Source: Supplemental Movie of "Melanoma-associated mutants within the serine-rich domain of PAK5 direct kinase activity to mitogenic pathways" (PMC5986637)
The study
The authors stably express wild-type or mutant FLAG-tagged PAK5 in human primary melanocytes immortalised with hTERT and CDK4 R24C (hMELT cells), and test what the variants do to cell behaviour and signalling, including single-cell migration.

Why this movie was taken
It illustrates the migration assay. Cells were loaded into the central seeding port of a fibronectin-treated microfluidic device and later starved in 0.1% serum, while full-serum medium was put in the flanking collection ports to create a gradient. Narrow channels (20 µm wide, 20 µm high, 700 µm long), seen here as parallel vertical lanes, join the ports. Single greyscale transmitted-light panel, no fluorescent marker. Coloured, numbered lines are tracks of individual cells drawn in ImageJ (MTrackJ); colours only tell cells apart. Images every 5 min for 12 h (145 frames). No clock or scale bar is visible. Which hMELT line (parental, wild-type or mutant PAK5) is shown is not stated.

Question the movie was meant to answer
How do single melanocytes move in the channels, how fast, and how consistently in one direction?

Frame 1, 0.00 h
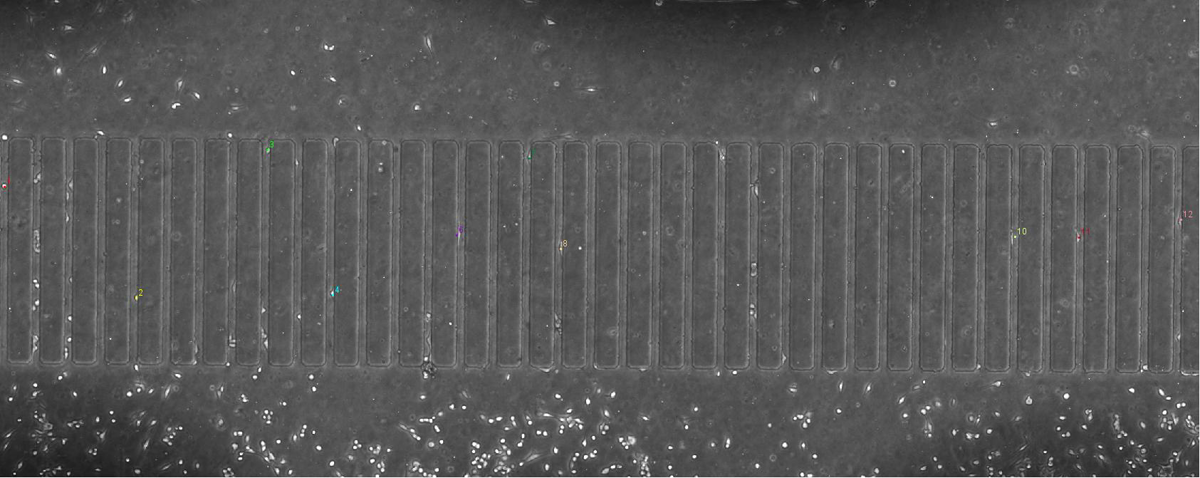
These immortalised human melanocytes crawl by pushing out an actin-rich front, gripping fibronectin through integrins and pulling the rear along with myosin. PAK5, a group II p21-activated kinase, is known from other work to act on the cytoskeleton and adhesions, so a variant could plausibly change speed or persistence. Each 20 µm channel reduces steering to a near one-dimensional choice of advance, pause or reverse. The serum gradient supplies growth factors that may bias that choice, while starvation lowers the background stimulus.

The crowded lower chamber is probably the seeding port, and the sparser upper one a serum-containing collection port. Many cells in the crowd are compact and refractile, so they are poorly spread; weak adhesion, starvation stress, death or rounding for division could each explain this, and one frame cannot separate them. Others there are elongated and evidently attached. Migration has probably already begun, because the numbered cells lie well inside the channels at different depths and cells 6 and 8 are stretched along the channel axis, whereas cell 4 is more compact. A few channels hold several cells or clumps, where contact could alter movement, while the tracked cells are mostly alone. Direction and speed cannot yet be read.

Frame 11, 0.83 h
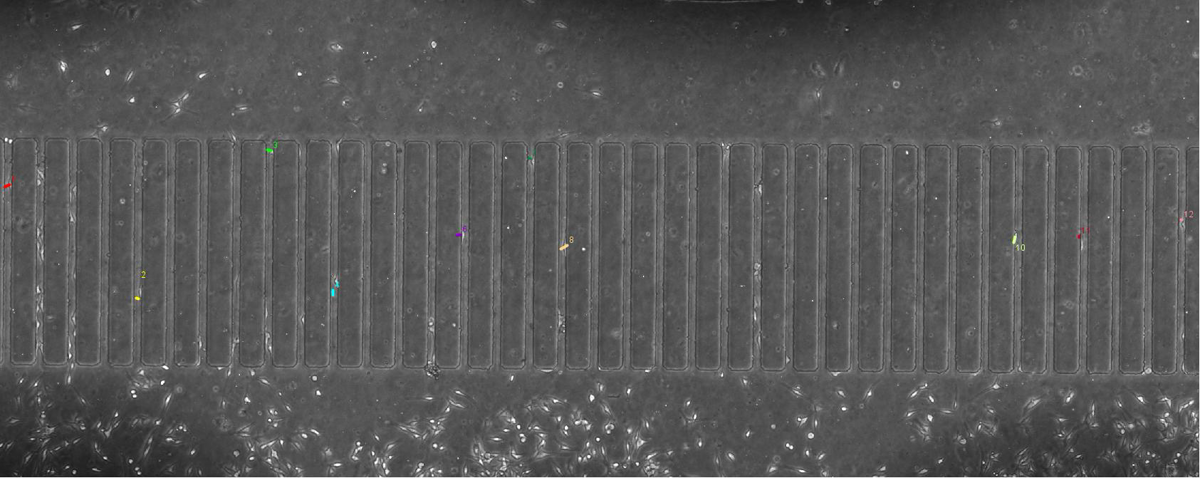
The melanocytes are mainly re-establishing adhesion and polarity before much travel. In the seeding chamber, many compact, bright cells flatten into dimmer, elongated shapes, a change already under way by 0.25 h and widespread by 0.83 h. Cells in the crowded channels do the same and stretch along the lane. Integrin binding to fibronectin, with Rac- and Cdc42-driven actin protrusion, probably powers this spreading; the channel walls then impose a long axis. A response so rapid and shared suggests recovery from loading, medium exchange or cooling, making death or division unlikely as the main cause of the rounding.

The tracked cells progress little. Cell 4 extends modestly toward the upper chamber, and cell 2 appears to stretch that way late on, while cell 10 shifts slightly toward the crowd, so no shared response to serum is evident. The sideways tracks reflect field drift. My inference that migration had begun was too strong: rounded cells inside channels could have been carried in during loading.

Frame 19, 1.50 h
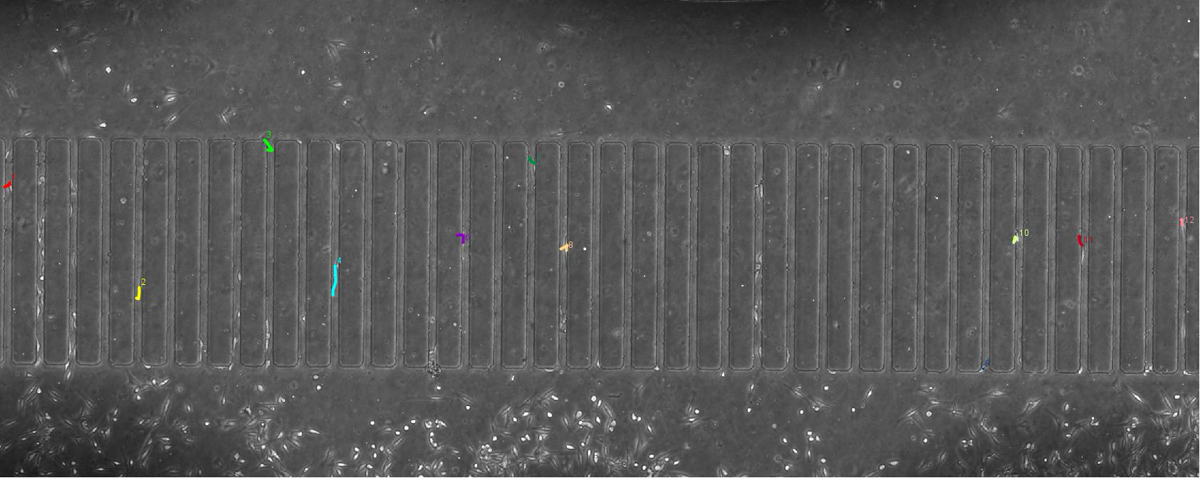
Cell 4 is now migrating in earnest, advancing roughly 60 µm toward the upper chamber in 40 minutes (scaled from the 700 µm channel). Cell 2 gains less ground the same way, cell 3 reaches the upper channel mouth, and cell 6 slips slightly toward the crowd. These differing responses in similar channels fit cell-to-cell differences in polarity and traction better than a uniform pull by serum. In the channel with a clump at its seeding-side mouth, a cell withdraws toward the clump by 1.17 h, either by retracting an adhesion or by crawling back.

In the seeding chamber, spreading continues until about 1.25 h, then melanocytes begin to contract patch by patch. In a cluster below that clump, several spindle-shaped cells collapse into compact, bright bodies between 1.25 and 1.42 h, while most neighbours stay elongated; across the middle of the crowd the number of compact cells rises only from about 25 to 33 by 1.50 h and is still climbing. Collapse that is fast within a patch but staggered between patches suggests actomyosin contraction or adhesion loss, perhaps after a flow, temperature or medium disturbance; synchronised division is unlikely. The earlier recovery was therefore not a lasting, one-way re-adhesion.

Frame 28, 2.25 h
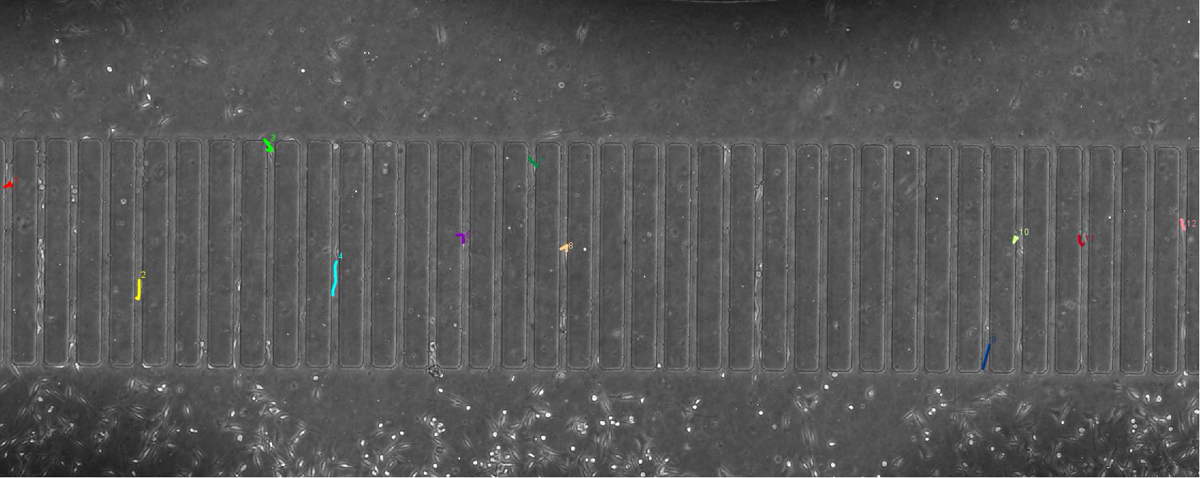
Cell 9 is now the clearest migrator. It leaves the seeding-side mouth and climbs toward the upper chamber, its track gaining roughly 60 µm. The track does so in one jump at 2.00 h, but the cell was already inching upward by 1.75 h, so this is delayed marking rather than a sudden sprint; its bright tip continues past the track end by 2.25 h. Cell 2 adds perhaps 20 µm the same way, whereas cell 4 has all but stalled. Movement is therefore episodic, probably because protrusion, adhesion turnover and rear release fall in and out of step.

Contraction extends to more cells. Between 1.83 and 2.00 h, cell 11 loses its long seeding-side extension and appears compact. In the middle of the seeding chamber, compact cells increase to about 40 by 1.75 h, roughly double the elongated ones, and then stop increasing, with others shortening in the upper chamber and some channels. Retraction at separate sites favours a shared disturbance acting through actomyosin or adhesion loss over local crowding, though the trigger is not visible.

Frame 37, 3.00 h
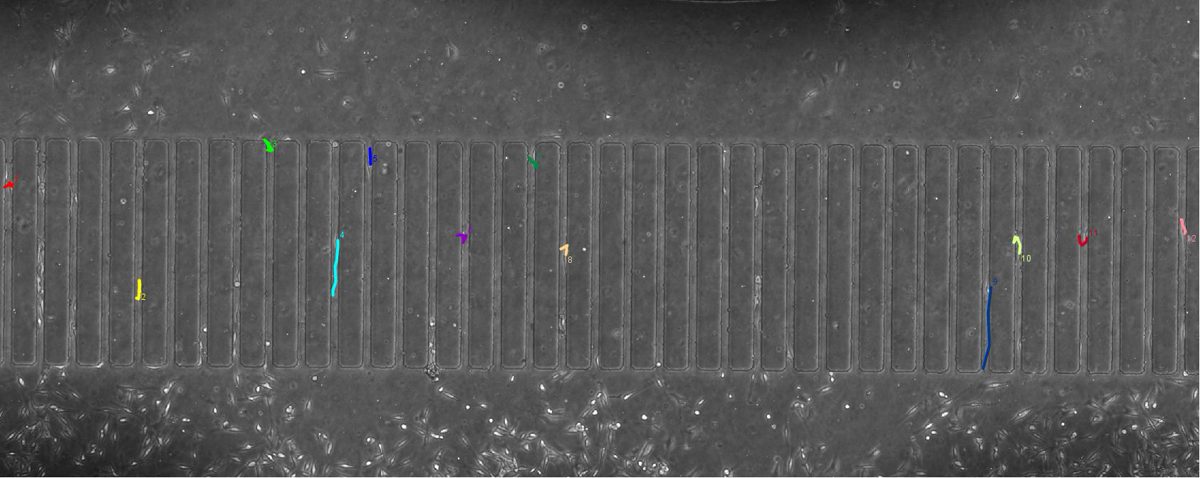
Cell 9 is sustaining polarised migration, which requires front protrusion and rear release to stay coordinated. Its body climbs about 110 µm toward the upper chamber in 45 minutes, roughly 2.5 µm/min, without visible reversal. Cell 4 adds about 65 µm the same way, mostly marked by 2.50 h. The tracks lengthen in half-hourly steps, so my earlier "stall" of cell 4, and the episodic movement I drew from it, may partly reflect sparse marking.

Direction still differs among cells: cell 10 slips some 25–35 µm toward the crowd, and newly tracked cell 5 appears to enter from the upper mouth and move down its channel. Serum can therefore be at most a bias here; a cell's existing front–rear polarity probably outweighs it.

In the seeding chamber, many rounded melanocytes elongate again, conspicuously by 2.67 h below cells 9–12. This reversibility argues against death as the main cause and fits transient contraction or weakened adhesion, followed by renewed spreading on fibronectin.

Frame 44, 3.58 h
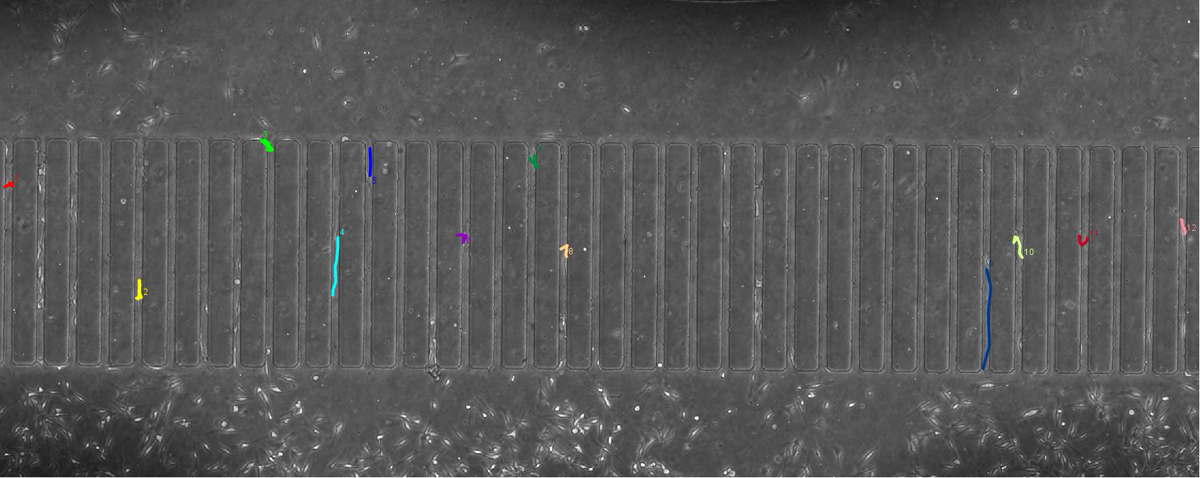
The tracked melanocytes are now clearly polarised in opposing directions. Cell 9 keeps climbing toward the upper chamber, but its track gains only about 55 µm, less than before, while cell 5 advances roughly 40 µm down its channel toward the crowd. Cell 10 slips perhaps 15 µm that way, and cell 4 gains almost nothing. Most of these gains are marked together at 3.50 h, so brief pauses cannot be resolved. Two committed cells moving oppositely, one apparently down the expected serum gradient, again suggest that self-sustaining Rac-driven front and myosin-driven rear activity outweighs external guidance.

Cell 2's number sits at the seeding-side end of its track, so my earlier reading of steady upward progress is doubtful; it may have reversed.

A melanocyte from the crowd spreads across the mouth of cell 8's channel and by 3.58 h seems to reach inside, probably testing adhesion and confinement. Seeding-chamber cells keep shifting between spindle-shaped and compact forms individually, without another shared rounding wave.

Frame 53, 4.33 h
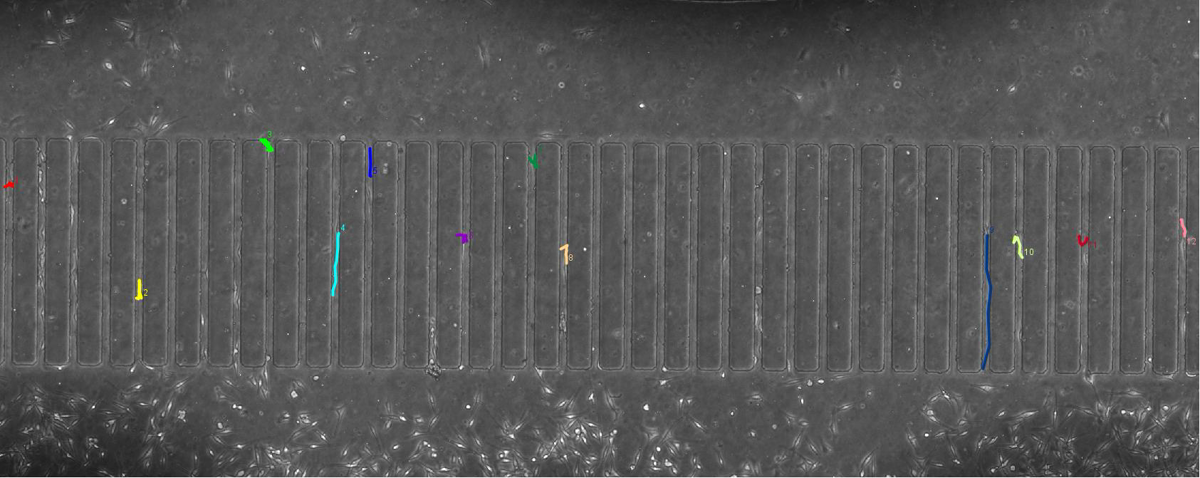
Directed migration is spreading to untracked cells, and one melanocyte probably divides inside a channel. Cell 9 gains about 110 µm toward the upper chamber, nearly all marked by 4.00 h, so its earlier slowing was not lasting. In a channel between cells 2 and 4, two untracked cells climb the same way, each covering roughly 90-100 µm in 45 minutes without visible reversal. Such persistence suggests a stable protrusive front and steady rear release.

In the next channel toward cell 4, a rounded cell becomes two bright bodies aligned with the channel by 3.83 h; these separate, then dim and elongate by 4.33 h. This sequence fits mitosis followed by daughter re-spreading better than contraction alone. CDK4 R24C resists p16 inhibition, which may help cells keep cycling in low serum.

Upward travel is not universal: cells 8 and 12 slip toward the crowd, while cell 5 gains nothing and cell 4 little.

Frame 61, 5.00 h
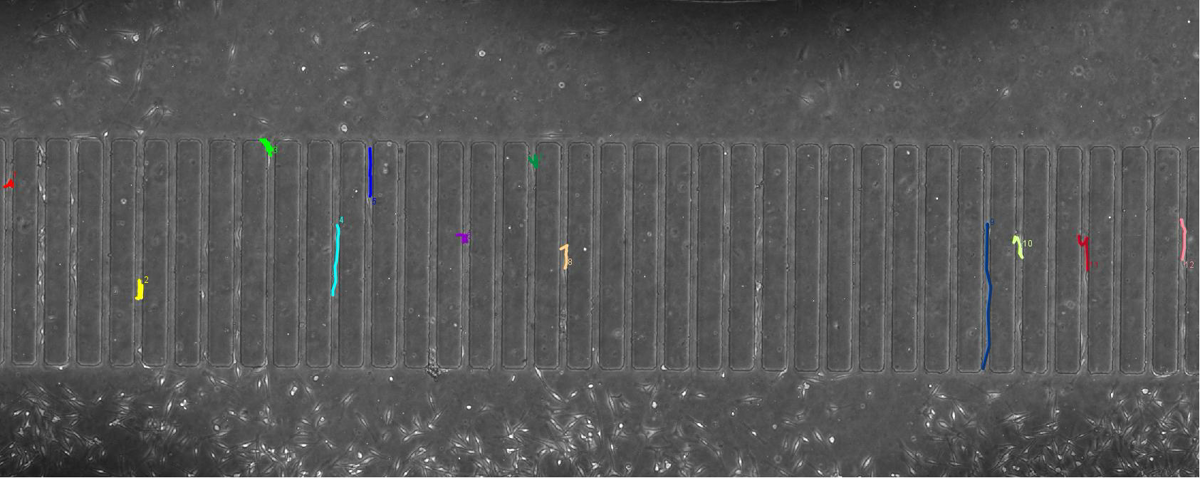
Entry from the seeding chamber is now visible as a shape change. At the mouth of cell 11's channel, a spread melanocyte becomes compact by 4.42 h, then lies stretched inside the lane by 4.58 h and remains there at 5.00 h. It probably releases its lateral adhesions, and the walls then confine actin protrusion to one axis.

Cell 11, higher in the same channel, gains about 65 µm toward the crowd, so the two may soon meet and test contact inhibition. Cell 12 covers a similar distance that way, and cell 5 resumes with about 60 µm. Cells 9 and 4 gain only about 25 µm toward the upper chamber. Tracked cells are therefore travelling more toward the crowd than toward the expected serum source, which again argues against strong serum guidance, although the gradient itself is not visible.

Cell 2's label moves back up over its own path, supporting a reversal rather than steady travel.

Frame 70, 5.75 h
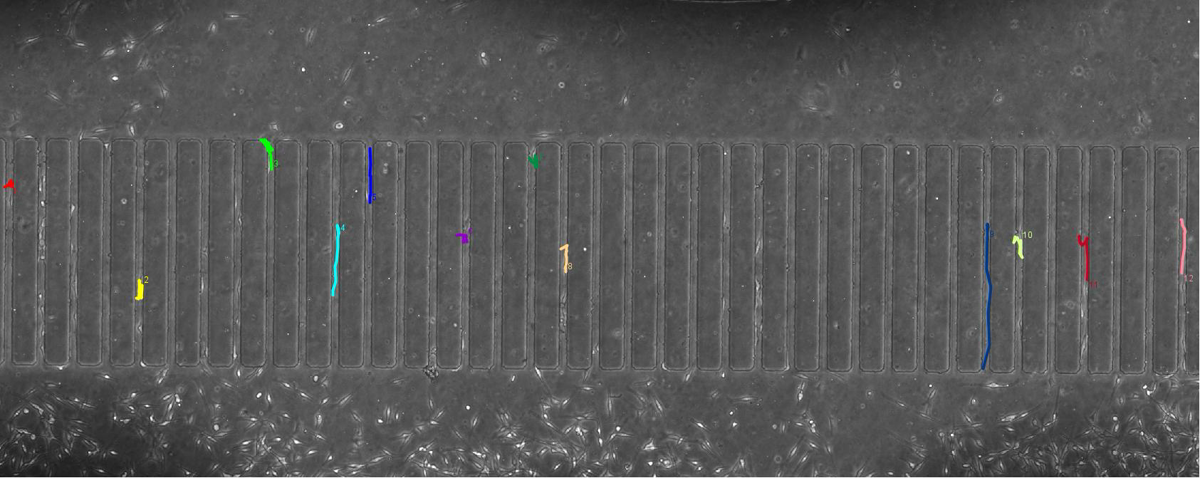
Polarity reversal is now probably joining the earlier pauses. Cell 9 adds nothing, and at 5.50 h its label drops back over its own path, suggesting a retreat of about 40 µm; cell 4's label shifts back slightly too. A front can collapse and re-form at the rear if Rac and myosin activities swap ends, so the long climb of cell 9 was probably persistence rather than irreversible commitment.

Most other marked moves lead toward the crowd. Cell 3 leaves the upper mouth and enters its channel by about 50 µm, cells 11 and 12 gain roughly 30–40 µm each, and cells 5 and 8 gain 15–20 µm, while cell 10 drifts back toward the upper chamber by about 25 µm. This further weakens strong serum guidance, though a decayed or absent gradient is equally possible.

Beneath cell 11, untracked melanocytes remain stretched in the same lane without clear recoil, so contact inhibition is still untested. Below cells 11 and 12, a melanocyte is spherical from 5.00 to 5.33 h and becomes two bright bodies by 5.50 h, which fits mitotic rounding and cleavage. Several neighbours become compact from 5.33 h without splitting, so local contraction or weakened adhesion probably acts alongside division.

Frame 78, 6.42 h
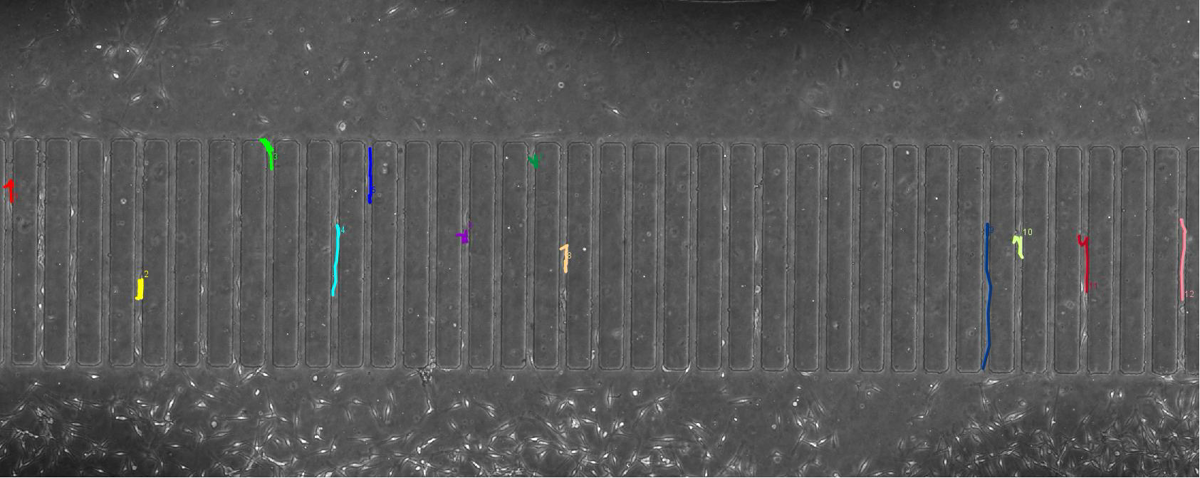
The tracked melanocytes are divided: the longest runs lead toward the seeding chamber, while several cells turn back. Cell 12 gains about 80 µm toward the crowd, near 2.7 µm/min if covered since the preceding half-hourly mark; cell 11 gains roughly 35 µm and cell 1, until now nearly stationary, about 40 µm. Cells 3, 5 and 8 instead retrace 20–30 µm of their own paths toward the upper chamber, probably by forming a new front at the former rear, and cell 9 recovers a little of its earlier drop. Doubling back leaves the track length unchanged, so a still line does not mean a still cell.

Beneath cell 11, untracked melanocytes climb until one meets it at about 5.83–6.00 h and a bright body lies beside the track end by 6.42 h. Opposing cells have probably met, or cell 11 has begun to turn back; the track line hides which, and no clear recoil is visible.

In the crowd below cells 11 and 12, many neighbours re-elongate, so the local rounding was again reversible. One cell there, spherical from about 6.00 h, stays round at 6.42 h and may be in mitosis. Two bright bodies side by side at 6.42 h were already separate cells that crawled together, so they are not a division.

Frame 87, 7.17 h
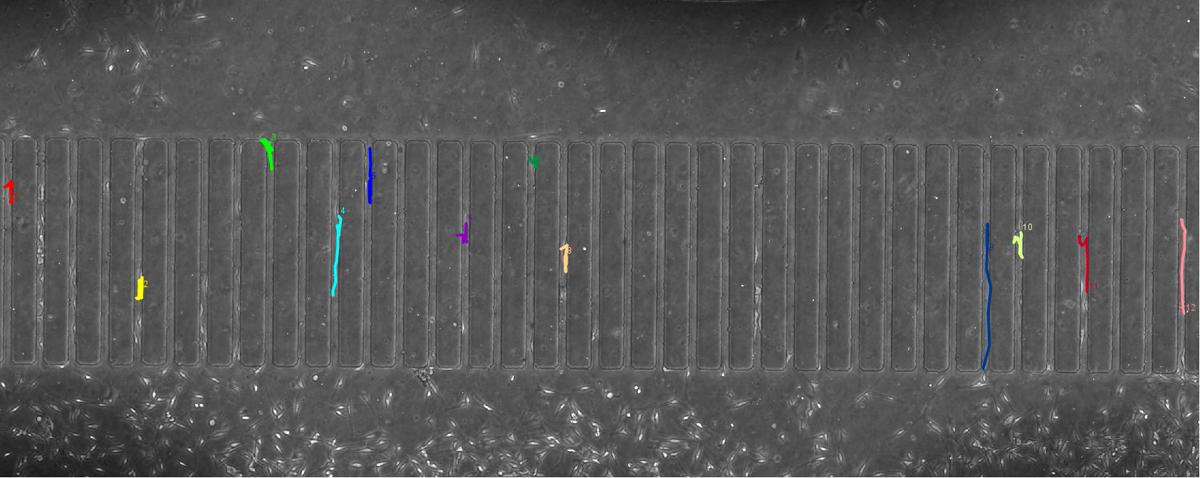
Reversals are now common among the tracked melanocytes, and the seeding chamber shows clear division. Cell 3 backs out of its channel to the upper mouth, a retreat of about 60 µm. Cell 5 retraces another 40 µm or so toward the upper chamber, so it has reversed since about 5.75 h. Cell 9's label drops about 50 µm toward the crowd at 7.00 h, and cell 2's drops back over its own path. Meanwhile cell 12 continues toward the crowd by about 40 µm, and cells 4 and 6 rise roughly 25–30 µm. Front–rear polarity therefore seems to be re-chosen cell by cell, with little sign of shared serum guidance.

In cell 2's lane, an untracked melanocyte from the seeding-side mouth climbs about 35 µm toward a cell ahead of it. In the second lane beyond, two cells descend toward one climbing from the mouth, so contact is imminent in both.

Below cells 11 and 12, the cell round since about 6.00 h becomes two bodies at 6.58 h. Below cell 2's side of the device, another rounds up by 6.67 h, elongates at 7.08 h and is two adjacent bodies by 7.17 h. Both sequences fit mitosis and cleavage. Another round cell nearby does not split, so rounding alone does not identify division.

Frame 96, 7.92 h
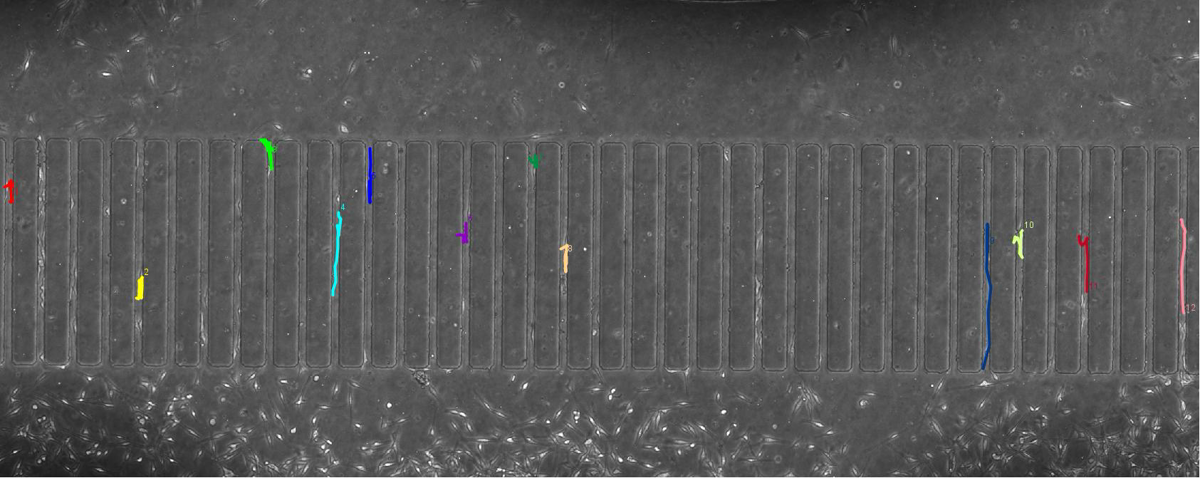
Tracked melanocytes are mostly in a low-displacement phase, with direction still changing cell by cell. Cell 2's label moves back up by 7.50 h and cell 9's recovers about 20 µm of its last drop, while cell 3 turns from the upper mouth and re-enters its channel by roughly 35 µm. Cell 5 pauses where its retreat ended. Cells 11 and 12 are no longer being marked, so their still tracks do not show that they stopped. Cell 4 keeps advancing: from 7.67 h its bright, compact body moves past its track end toward the upper chamber by perhaps 20 µm, probably as myosin pulls the rear up to an already extended front.

In cell 2's lane the untracked climber packs against the cell ahead by about 7.58 h without visible recoil. At the seeding-side mouth of cell 5's channel, a melanocyte wedges in around 7.42 h and stays there to 7.92 h, so squeezing in is probably slower here than the earlier entry into cell 11's lane.

The recently divided pair stays together at 7.33 h, then flattens and elongates by about 7.50 h, supporting mitosis followed by integrin-based re-spreading. A round neighbour remains spherical for the whole interval, making mitotic delay, weak adhesion or damage plausible.

